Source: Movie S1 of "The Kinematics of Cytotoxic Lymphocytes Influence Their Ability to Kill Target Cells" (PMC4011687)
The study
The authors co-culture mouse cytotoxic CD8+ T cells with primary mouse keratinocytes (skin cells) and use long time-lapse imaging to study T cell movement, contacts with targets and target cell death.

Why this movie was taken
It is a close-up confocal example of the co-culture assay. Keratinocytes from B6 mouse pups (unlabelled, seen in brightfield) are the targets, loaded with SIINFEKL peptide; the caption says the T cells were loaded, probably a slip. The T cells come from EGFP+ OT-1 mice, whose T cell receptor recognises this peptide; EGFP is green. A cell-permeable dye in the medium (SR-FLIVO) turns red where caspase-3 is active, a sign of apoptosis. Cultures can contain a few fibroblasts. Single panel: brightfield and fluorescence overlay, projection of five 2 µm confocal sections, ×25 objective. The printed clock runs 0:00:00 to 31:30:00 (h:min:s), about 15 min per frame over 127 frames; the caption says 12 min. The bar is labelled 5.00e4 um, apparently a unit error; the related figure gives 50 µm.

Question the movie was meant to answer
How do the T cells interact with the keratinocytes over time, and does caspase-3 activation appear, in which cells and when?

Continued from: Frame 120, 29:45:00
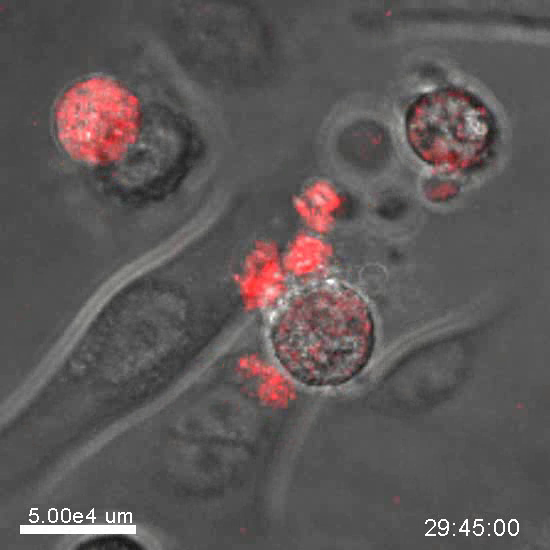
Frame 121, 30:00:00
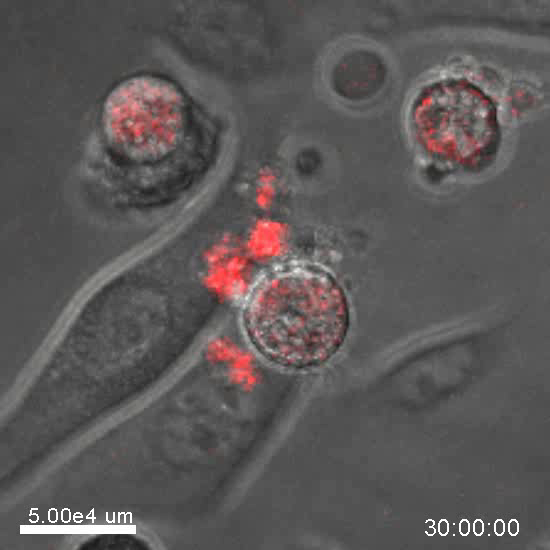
The main change is movement, not a new death. The strongly SR-FLIVO-positive round cell shifts about 20 µm and now overlaps its dark, unlabelled neighbour, so it is loosely attached and may be riding up onto it. Its signal weakens, but FLIVO-type probes bind active caspases covalently, so lifting partly out of the confocal sections is likelier than caspase-3 turning off. The neighbour keeps a ruffled edge and little signal.

The long-contacted keratinocyte and the positive bodies around it shift together by roughly 12 to 18 µm while a flat cell's nucleus nearby barely moves, so the remains probably adhere to it, or flat cells carry the group. The keratinocyte's scattered signal is about unchanged, and it still does not fragment. The uppermost body shrinks, perhaps by breaking up or leaving focus.

The blebbing cell remains positive, with buds and a positive lobe now on other sides; it may have rolled as well as budded. The flat neighbour keeps a clear, SR-FLIVO-negative nucleus.

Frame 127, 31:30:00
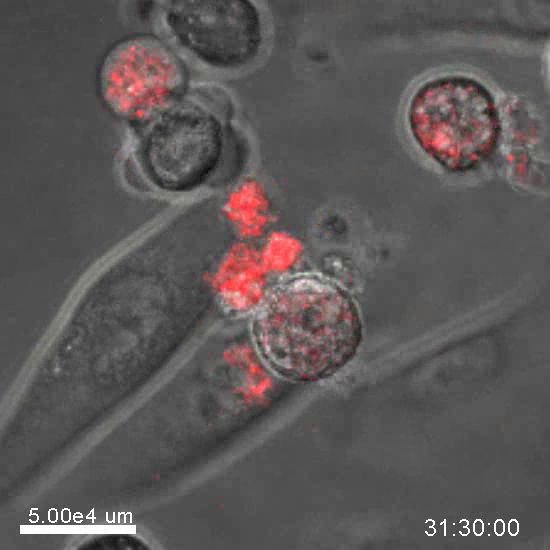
The movie ends with another probable keratinocyte blebbing. The dark neighbour of the strongly positive round cell loses its ruffled edge; a clear bulge stands out from it by 31:00, and by 31:15 to 31:30 it is a sphere ringed by large, clear, thin-walled bulges. Membrane lifting from a contracting cortex would explain this. It remains almost SR-FLIVO negative, so death is not established, although the earlier blebbing cell also became positive only hours later. No EGFP+ T cell is visible, so direct T cell killing is not shown. A further rounded, SR-FLIVO-negative cell coming into view from 30:30 carries small dark blebs.

The earlier blebbing cell now has a smooth margin beside a chain of partly positive fragments, probably shed apoptotic bodies. The long-contacted keratinocyte stays spherical and weakly speckled, neither fragmenting nor brightening. The uppermost positive body regains its size by 30:15 to 30:30, so its apparent shrinkage was probably defocus, not breakup.

Flat cells beneath reshape their margins and keep SR-FLIVO-negative nuclei. Caspase-3 activation in keratinocytes is therefore late, uneven and not universal, with no consistent link to visible T cell contact.

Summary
EGFP+ OT-1 T cells should recognise SIINFEKL peptide on keratinocytes and trigger death, which SR-FLIVO reports if caspase-3 is active. T cells died first: two beside a migrating, granular keratinocyte were probably lost by 1:45 and 3:15, and a third that had lain against it ruptured by 7:45. Another reached its rear by 0:45–1:15 and probably stayed beside it for about 22 hours, while the keratinocyte crawled, spread and reshaped with only confined SR-FLIVO specks. That T cell's EGFP dimmed and returned repeatedly, probably because it moved through the confocal sections. The keratinocyte contracted at 16:30, blebbed abruptly at 21:15 and was a granular sphere by 21:45, shedding probable giant blebs. The T cell's EGFP and outline were gone by 23:15, probably through rupture. SR-FLIVO specks became clear in the keratinocyte by 26:45–27:45 and covered much of it by 29:45. Separately, one attached cell blebbed from 19:15 and became positive by 23:00–25:00, a rounded one turned strongly positive at 26:00–26:30, and a third blebbed from about 31:00. Flat neighbours survived, and one cell that rounded by 22:30 spread again by 27:30.

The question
Partly answered. T cell contact can be very long and does not kill quickly: the T cell was still attached at 18:00, and the keratinocyte blebbed only about 20 hours after first contact. It was speckled throughout by 31:30, suggesting late, weak caspase-3 activity. Two probable keratinocytes elsewhere became more clearly positive at 23:00–31:30, without visible T cell contact. Several early signals came from dying T cells instead; in later work this group recalls that T cell loss accompanied target loss, usually after prolonged attachment (PMC5520949). Under 7% of keratinocytes died in 30 hours without T cells or peptide in their similar assay (PMC5814191), but one contacted cell, with no control in this movie, cannot show that the T cell caused death. Adhering debris and dye entering damaged cells limit the SR-FLIVO reading, and distances depend on a doubtful scale bar.

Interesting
First, membrane failure and caspase-3 signal separate. Two keratinocytes blebbed about four and more than five hours before clear SR-FLIVO signal, another became positive without visible blebbing, and a T cell swelled and burst before its remains became clearly positive. The timing differences are fairly certain; different death routes are a guess, since the dye may lag. A caspase-3 FRET reporter with a membrane-integrity dye, with and without caspase or ROCK inhibitors, would test this.

Second, the contacted keratinocyte probably engulfed apoptotic debris: from 4:45 specks gathered by its nucleus, grew, then shrank by 15:30–16:30. This could be corpse clearance, and could mislead automated scoring of death. Confidence is moderate, because debris may lie on top. Labelled corpses, a pH-sensitive dye and full z-stacks would decide.

Third, a flat cell below the pair shows two nucleus-like areas divided by a dark line at 14:30, 18:00 and 25:00. It may be binucleate, or two tightly joined daughters. Confidence is low; nuclear and membrane labels would distinguish them.

